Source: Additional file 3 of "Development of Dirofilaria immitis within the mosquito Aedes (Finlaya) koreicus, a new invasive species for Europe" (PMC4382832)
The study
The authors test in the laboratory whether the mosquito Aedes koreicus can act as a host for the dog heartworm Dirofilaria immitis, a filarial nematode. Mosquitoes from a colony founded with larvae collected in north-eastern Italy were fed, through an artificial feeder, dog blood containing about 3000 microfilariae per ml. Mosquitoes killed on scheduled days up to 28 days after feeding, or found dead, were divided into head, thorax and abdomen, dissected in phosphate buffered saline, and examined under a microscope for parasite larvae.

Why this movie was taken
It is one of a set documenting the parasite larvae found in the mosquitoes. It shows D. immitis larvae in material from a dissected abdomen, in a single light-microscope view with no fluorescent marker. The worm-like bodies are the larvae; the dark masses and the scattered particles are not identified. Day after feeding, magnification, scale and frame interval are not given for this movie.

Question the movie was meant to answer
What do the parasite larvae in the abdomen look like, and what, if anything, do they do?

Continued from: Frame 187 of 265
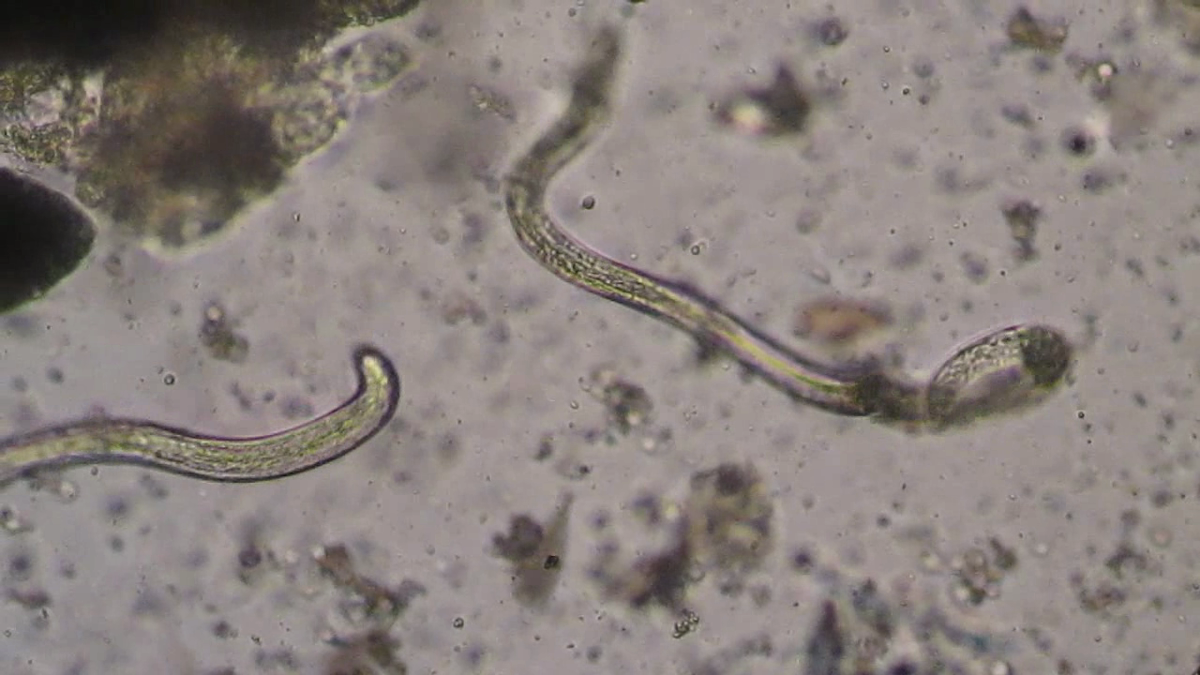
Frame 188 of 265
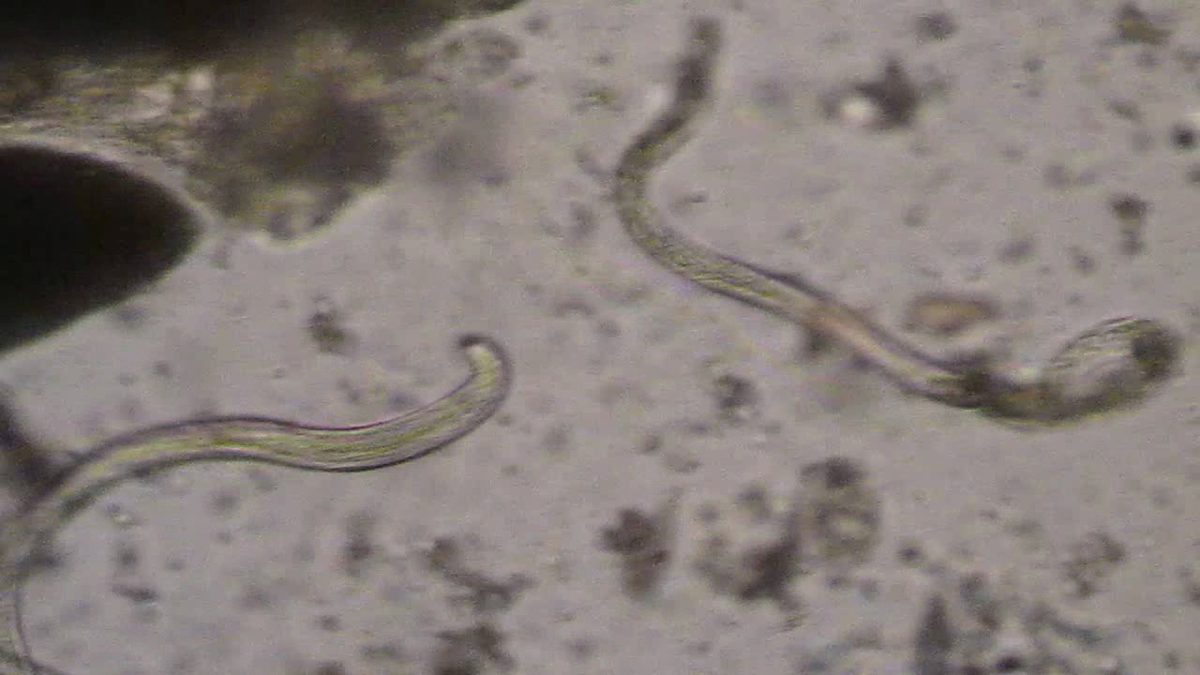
The larvae essentially hold their postures here, so this step shows muscle tone being maintained rather than a new movement. The long larva keeps its coil, its shallow trunk and its raised far end, and nearly all the displacement is a moving view, since debris shifts with both worms. The neighbouring larva may turn its tip slightly farther into the crook, but the change is only a small fraction of a body width. Softer focus could contribute, and some time may have been skipped.

The moved view uncovers more of the neighbouring larva, whose trunk bends away sharply beyond its arch. Another body stretch lies beyond that bend; it could be the same larva doubling back or a second one crossing it, so the count remains open. The long larva's far end still lies well clear of the granular mass, supporting the view that it was not firmly held there. The smooth, opaque body beside the mass is also more exposed, but its identity remains uncertain.

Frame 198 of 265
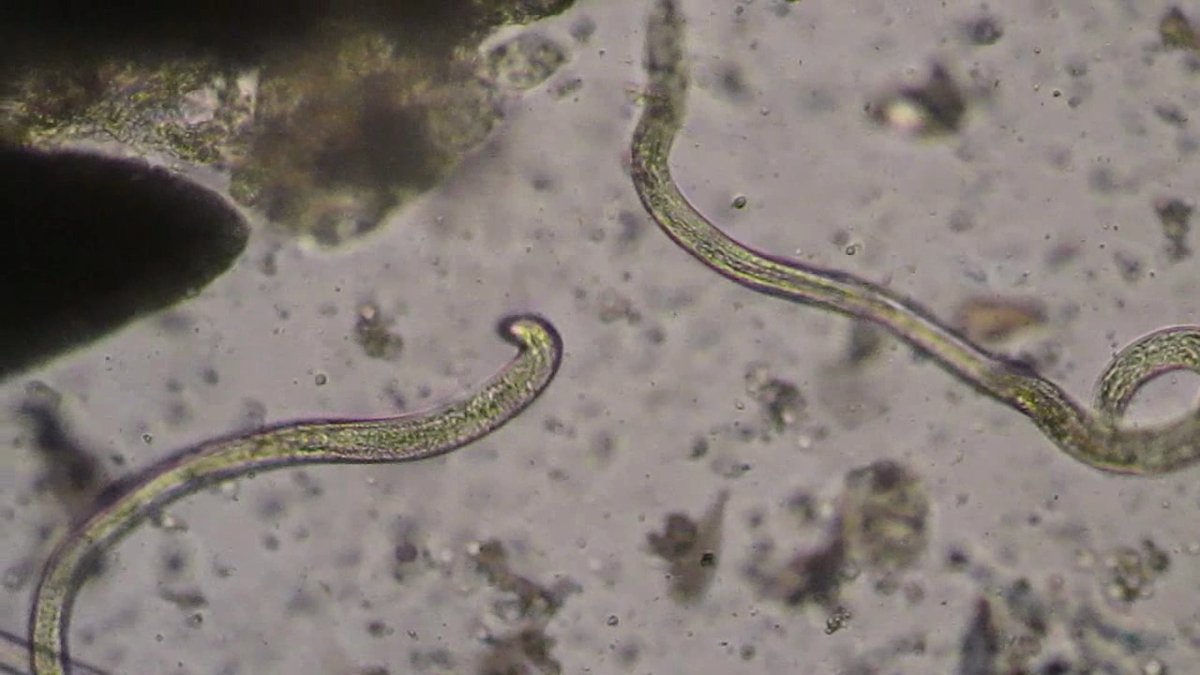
The long larva is loosening its tight coil while straightening the bend near its far end, so muscle at both ends is easing or being countered and the body is stretching out. Its far end swings back toward the granular mass by about two body widths relative to debris, without touching it, while the coil opens into a wider ring that partly leaves the view. These changes build gradually. The recovery of length supports the view that the earlier shortening came from posture.

The neighbouring larva keeps its crook and mainly lifts its front stretch by roughly half a body width, probably from a small change in muscle tone. Sharper focus shows its trunk continuing smoothly around the bend, so the stretch beyond probably belongs to the same animal. Fine lines crossing it at the field's edge remain unidentified.

The clearer view also shows granular contents within intact walls, consistent with healthy larvae. I cannot trace a gut well enough to assign a stage.

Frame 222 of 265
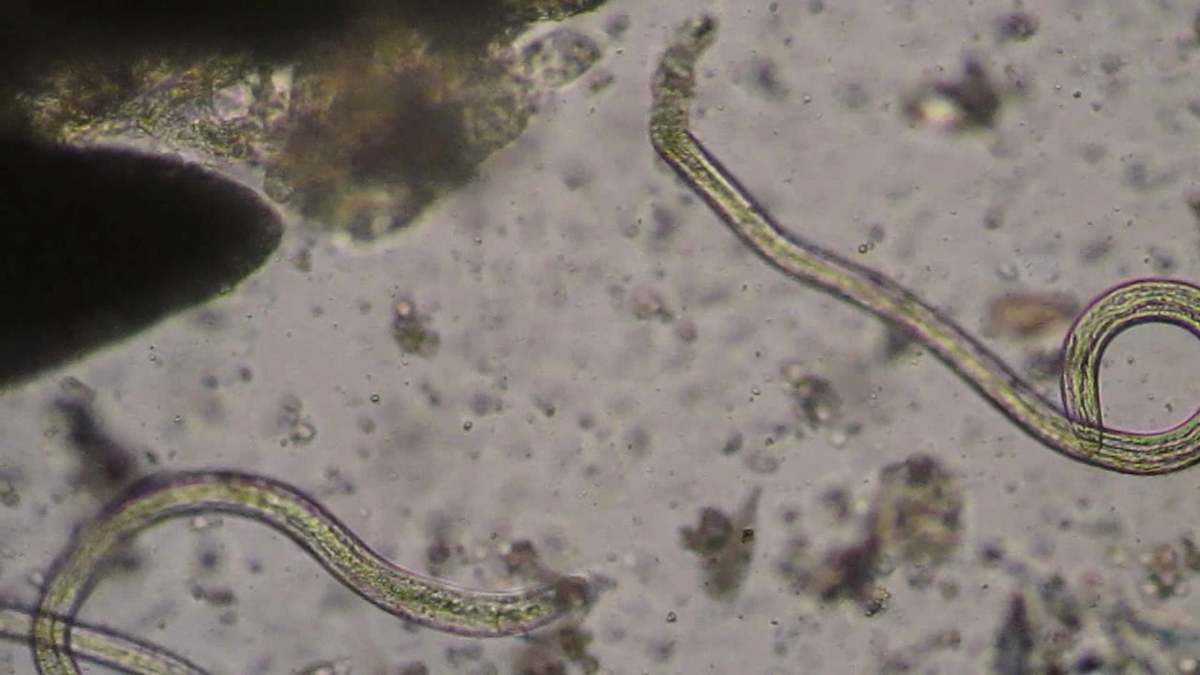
The neighbouring larva breaks its long-held crook and throws its free end away from the granular mass, a large bend reversal showing that its quiet spell was not weakness. The crook unrolls first, exposing a tapered tip; the end then sweeps about six body widths past stationary debris, fastest midway, and slows over a debris clump. The trunk arches one way and dips the other, so opposite muscle sides are probably contracting in successive stretches, the basis of nematode undulation. One reversal does not establish travel.

The fine lines I left unidentified now prove to be the edges of another body stretch crossing this trunk, either the same larva or another.

The long larva bends its far end sharply away from the mass, bringing a blurred, blunt tip into view, while its trunk straightens. Its ring moves inward by one to two body widths and overlaps the trunk, so the earlier loosening did not lead to full extension.

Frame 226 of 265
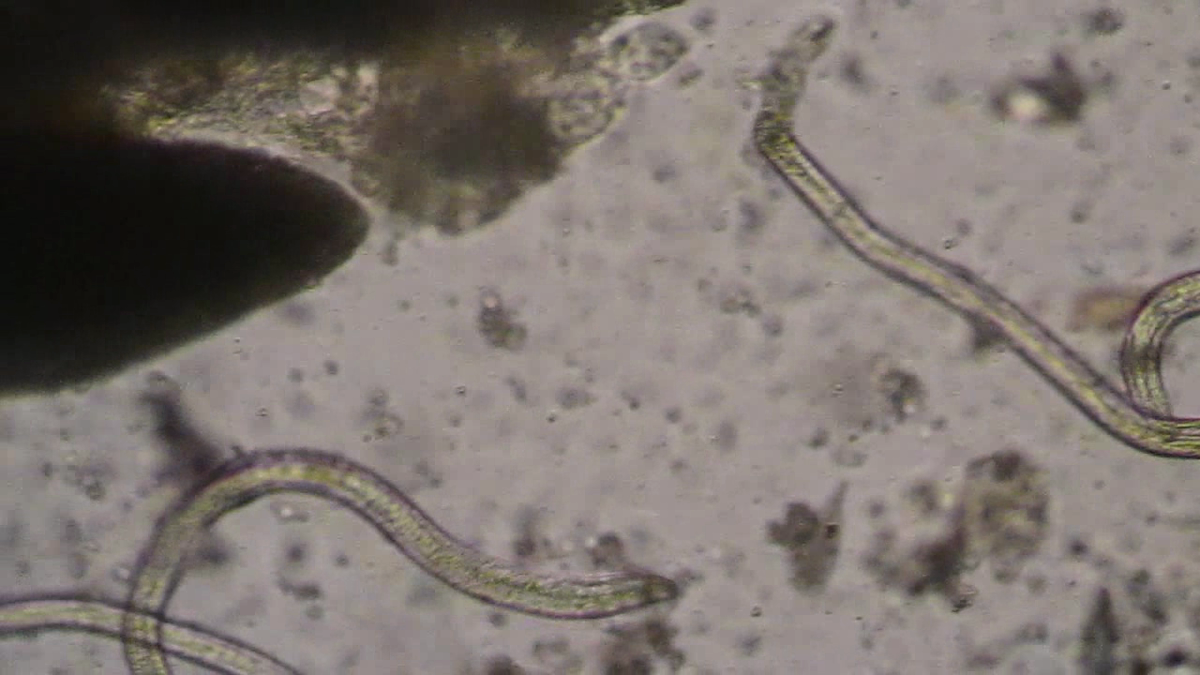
Both larvae are settling into nearly held postures after the large swings, with muscle making only small corrections. Relative to the debris, the long larva carries its far tip a little farther from the granular mass, by nearly a body width, mostly early in the interval. Its ring creeps gradually toward that end by roughly half a body width, while the straight trunk between them hardly moves. Muscle near the two ends is probably still adjusting while trunk tone stays steady. The far end remains blurred beyond its sharp bend, so it probably tilts out of focus and its shape there is unreliable.

The neighbouring larva keeps its S-shaped wave, lifting its trunk by less than half a body width while its tip stays nearly in place. Its reversal has therefore ended without a second wave, so it still shows no sustained crawling. The opaque body and granular mass move only with the view and show no activity of their own.

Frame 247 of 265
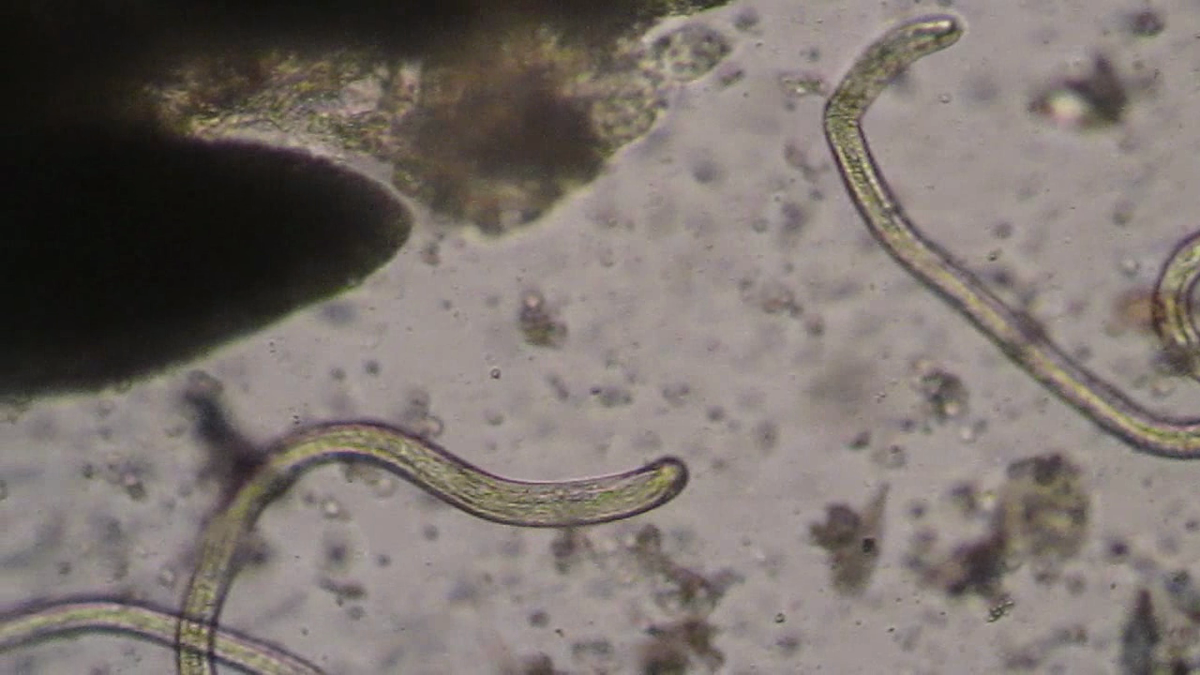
The larvae have not settled after all: muscle near their ends drives new movements while the rest of the body changes less. The neighbouring larva first dips its free end by about a body width onto the debris clump, blurs as the end leaves focus, then brings it back sharp and, after a brief pause, curls it up about two and a half body widths above its starting level. The blur and return suggest bending in depth. The end now looks rounded, with a bright spot inside; since this same end showed a slim tip as the crook unrolled, the tip is probably turned under in depth. The clump stays put, showing no sign of grip.

The long larva eases its sharp bend into a smoother curve and swings its far end about two body widths farther from the granular mass, bringing its blunt, rounded tip into focus. Its ring end draws back from the trunk, briefly exposing a narrower tip. The two ends may therefore differ in shape, but I cannot assign head and tail. Neither larva crawls.

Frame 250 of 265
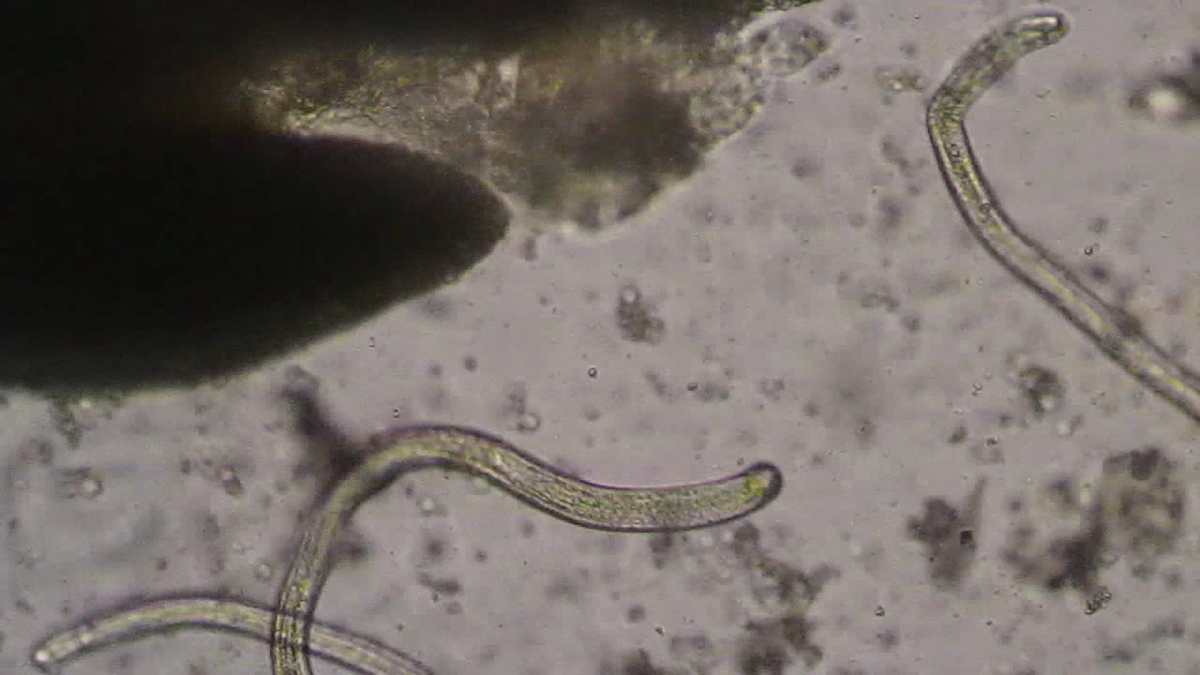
The larvae mostly hold their postures, so muscle tone is again maintaining shape rather than driving a new movement. Most of the displacement is a rapid shift of the view, which carries debris and worms together. Relative to the debris, the neighbouring larva lowers its whole front stretch, arch and upcurled end together, by about a quarter to a third of a body width. The curl itself hardly changes, so muscle tone farther back probably eased slightly. The long larva keeps its bend and blunt tip almost unchanged.

The moved view shows that the body stretch crossing the neighbouring larva's trunk ends nearby in a pale, narrow tip. This could be the same larva's other end or a third worm, because the connection is hidden. The tip is too indistinct to show the tail structures that could help confirm the stage.

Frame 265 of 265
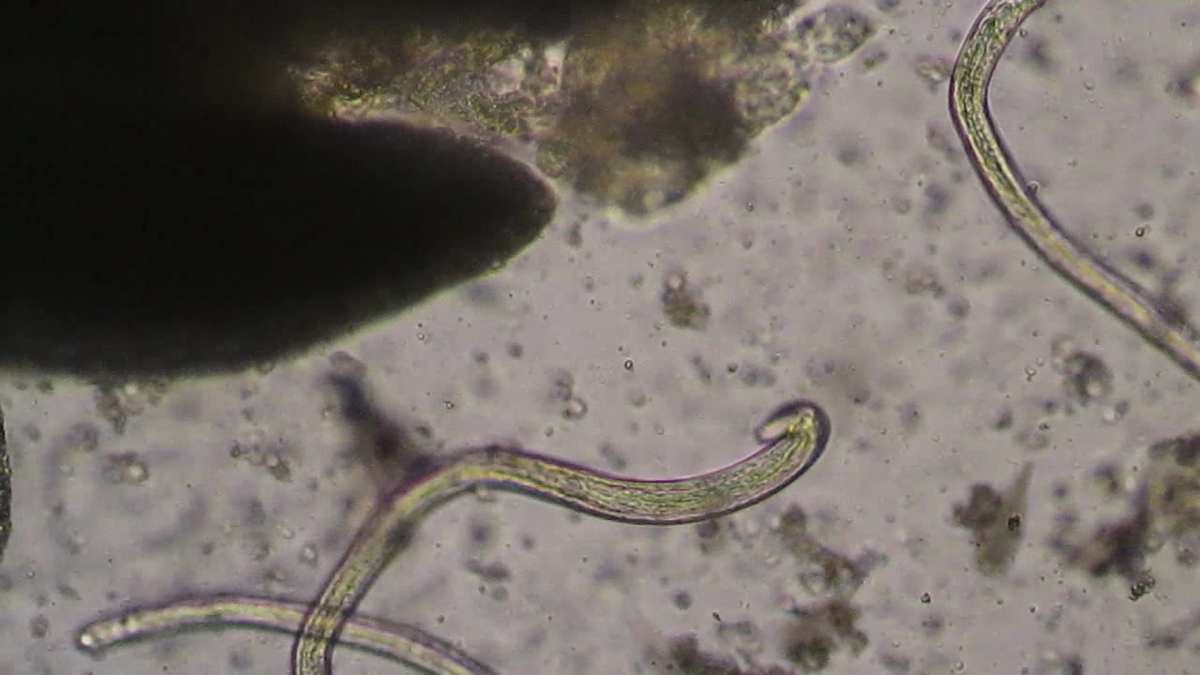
The neighbouring larva curls its free end back into a tight crook, the same posture it broke earlier, so muscle on one side is contracting strongly over a very short stretch. Relative to the debris, the end rises by roughly three quarters of a body width while the trunk's arch flattens. The curl builds progressively, and the folded-back tip comes into view last as a slim point. That confirms that the rounded outline was a bend, with the tip turned in depth.

The long larva eases its far bend, lifting that end out of view while its trunk changes little. The crossing stretch with the pale tip hardly moves.

The movie closes with slender, intact, vigorously bending larvae, so they lived and very probably grew inside this mosquito. Their proportions favour the third stage, but no tail structures or scale confirm it. None crawls steadily, and infectivity is not shown.

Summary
*Dirofilaria immitis* larvae bend by contracting longitudinal muscle against a pressurised body cavity and elastic cuticle. They do so repeatedly here while nearby debris holds its place, so flow is not moving them. In frames 2–129, a folded larva tucks both ends away (by 35), frees one (by 68), slides through its own crossing (by 101) and winds its other end into a ring (by 129), while its neighbours hook, extend and curl. The view is cut or moved at frame 130, so individuals cannot be followed across it with confidence.

In frames 130–187, a long larva opens its hook, straightens its trunk, swings clear of a granular mass and coils. It loosens by 198 and bends its far end sharply by 222. Its neighbour breaks a held crook by 222, curls its end upward by 247 and re-forms the crook by 265. Pauses separate these movements. Ends often bend while trunks stay steady, and no larva crawls steadily. Frame interval is unknown, so speeds cannot be given.

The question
The larvae are slender, smooth-walled and intact, with granular contents; one is roughly 30 to 35 times longer than wide (frame 165). They are alive and active: they coil, hook, straighten and reverse bends (35–129, 156–187, 198–222, 247–265). The movie answers the question clearly for general appearance and movement, but only partly for development. In two other *Aedes* species, *D. immitis* larvae average 10 to 11 times longer than wide at 7–9 days and about 35 times when full-grown (PMC5319011). In companion movies from this study, larvae labelled second stage are stout, whereas those labelled third stage, leaving the proboscis, are at least 35 times longer than wide. Third stage is therefore the likelier reading here. Microfilariae are equally slender, but the blunt ends and lengthwise internal lines argue against undeveloped ones. The parasite thus very probably developed in *Aedes koreicus*. Without scale, day or clear tail structures, the stage remains an inference. Migration to the head, infectivity and transmission are not shown in this movie, nor how many mosquitoes carried such larvae.

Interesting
1. Bending is often confined to the ends while the trunk holds its shape (165–187, 222–247). Nerve and muscle may be controlled regionally, or saline may give too little grip for crawling. I am confident of the pattern, not the cause. Test: track curvature along whole larvae in saline, haemolymph-like medium and soft gel.

2. The neighbouring larva repeatedly returns to a tight crook at one end (165–198, again at 265). This could be a preferred posture, a probing movement or chance. Confidence is low from one animal. Test: identify head and tail at high magnification and score postures in many larvae of known stage.

3. The long larva's far end lies at the granular mass, then swings free with no visible strand (156–187), blurring as it goes. It could have been leaving mosquito tissue, or merely overlapping or loosely caught, which I think likelier. Test: identify the mass, image intact Malpighian tubules through focus during larval emergence, and section tissue at successive days.

